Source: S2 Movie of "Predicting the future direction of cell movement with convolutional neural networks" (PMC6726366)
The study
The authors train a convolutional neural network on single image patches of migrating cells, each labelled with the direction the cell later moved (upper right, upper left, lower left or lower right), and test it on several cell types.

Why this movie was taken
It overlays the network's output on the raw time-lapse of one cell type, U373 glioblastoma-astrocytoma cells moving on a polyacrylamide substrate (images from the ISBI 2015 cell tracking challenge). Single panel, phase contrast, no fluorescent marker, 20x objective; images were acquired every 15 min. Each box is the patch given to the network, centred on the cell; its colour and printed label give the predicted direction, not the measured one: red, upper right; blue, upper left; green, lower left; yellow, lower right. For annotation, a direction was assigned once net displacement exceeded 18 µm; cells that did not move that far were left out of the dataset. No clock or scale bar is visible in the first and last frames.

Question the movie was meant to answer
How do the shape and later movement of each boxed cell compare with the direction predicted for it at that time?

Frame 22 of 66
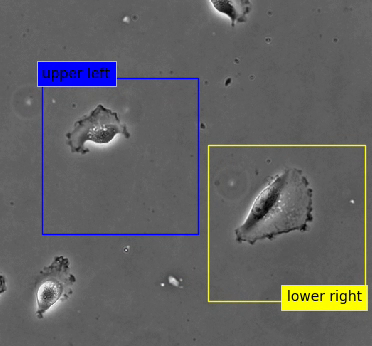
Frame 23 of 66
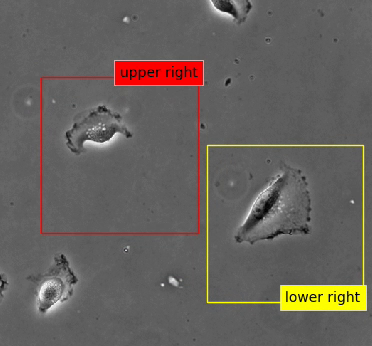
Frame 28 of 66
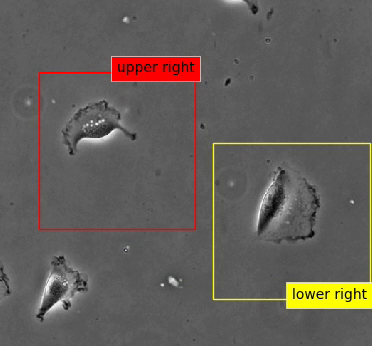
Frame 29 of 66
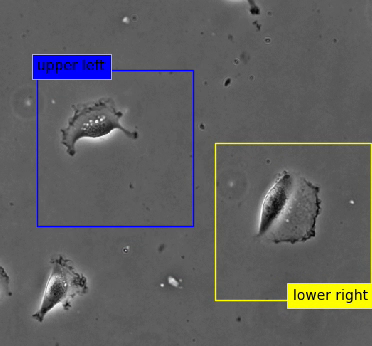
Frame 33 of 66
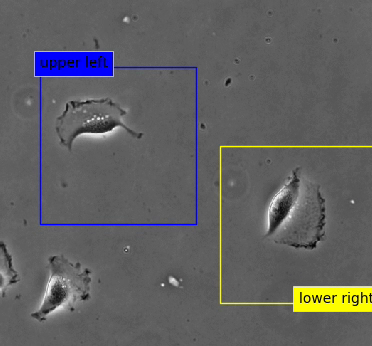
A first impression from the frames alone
Tails form twice by converting a corner of the front, always on the same side. The first lower-right tail (about frames 10-18) recoils. A ruffled horn then appears on the right flank of the front at 21-22 and becomes the next stalk. After that stalk retracts at 49-51, the right corner of the crescent draws out into a third tail at 54-66. So tails two and three begin as lateral front edge and not as leftover rear, and they recur on one flank. This suggests a memory of where the rear forms, or a flank that regularly loses the competition to be front. The notes describe each step but not the repetition. Memory is inference; uneven grip on the gel could also bias the side.

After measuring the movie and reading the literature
Cell tails often grow from front corners
In one movie of brain-tumour cells, 5 of 11 new tails clearly began as an end of the ruffled front and 4 more as such an end merged with the old tail, but they formed on both sides, so there is no evidence of a remembered side.

What cannot be tested comes first. Memory of a side needs many cells and a shuffled control, and the mechanism needs actin, adhesion and myosin images. This movie has one field, phase contrast and 15-min frames, and no other U373 movie is available.

What is seen: of 11 tails whose start is visible, 5 begin cleanly as an end of the ruffled front, 4 as such an end merged with the old tail's remnant, 1 is unclear, and 1, in a rounded non-crescent cell, comes from the rear. The count is by eye, by one unblinded observer.

In the left boxed cell, the lower end of the right ruffle stands apart from the old rear at frame 8 and is the first lower-right tail by 10-12. After that tail recoils, the right end of the ruffled rim splits off as a horn at 21-22 and is a stalk by 24. Its tip then advances about 24 px, roughly 25 µm; drift is about 1-1.5 px. The reader was right about this tail. The third tail is mixed: its corner exists before the second tail lets go, but the recoiling bulb fuses with it at 51-53.

The same-side claim fails. The cell's left corner also makes a stalk, lost by 58, and its first tail is lower left. Four of five tails on one front end would arise by chance 37.5% of the time. The right boxed cell has a tail at each end. The top cell repeats at one end three times, but its other end is out of frame.

The best explanation, inferred, is that crescent ends stall and stay attached while the cell moves on, and the nearest end supplies the next tail. Outward growth of the second tail, a right-flank horn that was withdrawn and the rear-born tail show that this is not the whole story. Faint spots near two tips leave room for local grip.

RPE1 and NIH/3T3 movies give no clean repeat (0 of 2). The paper's text, main figures and S1-S4 do not report tail origin or side. The nearest paper opened, on keratocytes, explains stalled flanks; what remains new is this small event count. Closer papers may exist that the searches missed.

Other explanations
1. Memory of the rear's side. For: 4 of 5 tails of the left cell, by front end, are on the right. Against: the left stalk, the first lower-left tail of unseen origin, one tail at each end in the right cell, and a 37.5% chance under a fair coin. Steady heading gives the same repetition. About 5%.

2. Sticky patch or debris on the gel. For: a faint fixed spot at about (126,110) lies beside the withdrawn horn and tail 3's tip, another near the left stalk. Against: tails 1 and 2 were rooted about 20-65 px away with no visible spot. Gel grip was not measured. About 10% as main cause of side; a local contribution is open.

3. Old tail re-used. For: 4 of 11 tails merge with the old remnant, and 1 of 11 comes from a rounded rear. Against: 5 of 11 are clean front ends. About 25% as the main source of the merged ones; under 5% for tails 1 and 2.

4. Imaging artefact: drift about 1-1.5 px, stalks resolved over many frames. Under 2%.

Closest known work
Nearest opened: PMC3086868 (passages), fish keratocytes. Same: crescent geometry, protrusion stalling at the cell sides through adhesions, myosin and branched-actin density; left-right asymmetry at high adhesion. Differs: in the passages read, no front end becomes a long stalk and no sides of successive tails are counted. Left as new: the event-by-event count of front ends becoming tails in U373 cells. It cites 'Bipedal locomotion in crawling cells' (2010), which I did not read and which may be closer.

PMC10881163 (passages): fibroblasts retract narrow tails abruptly, keratinocytes keep a stable rear. Same: abrupt release. Differs: tails not traced to a front end in the passages read.

PMC7407199, PMC5705165 (not opened; abstract openings): related only. From memory, untested: fibroblast protrusion branching and pivoting, stabilised tails steering RPE1 cells; searches 21 and 23 did not return them.

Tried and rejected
Drift and repeated frames as a source of tip motion: rejected. Whole-cell segmentation for area and core: the mask splits after frame 29, so only tip positions checked on overlaid contours are used. Left-side tails sought as a test of 'always right': found. Clean conversions sought in RPE1 and NIH/3T3: not found; an RPE1 cell extends side processes at 29-45, and an NIH/3T3 side lamella thins to an arm at 19-24 where it meets another cell's tail. Lower-left U373 cell checked as a counter-example: it makes a tail from a rounded rear at 15-20 and is counted against.

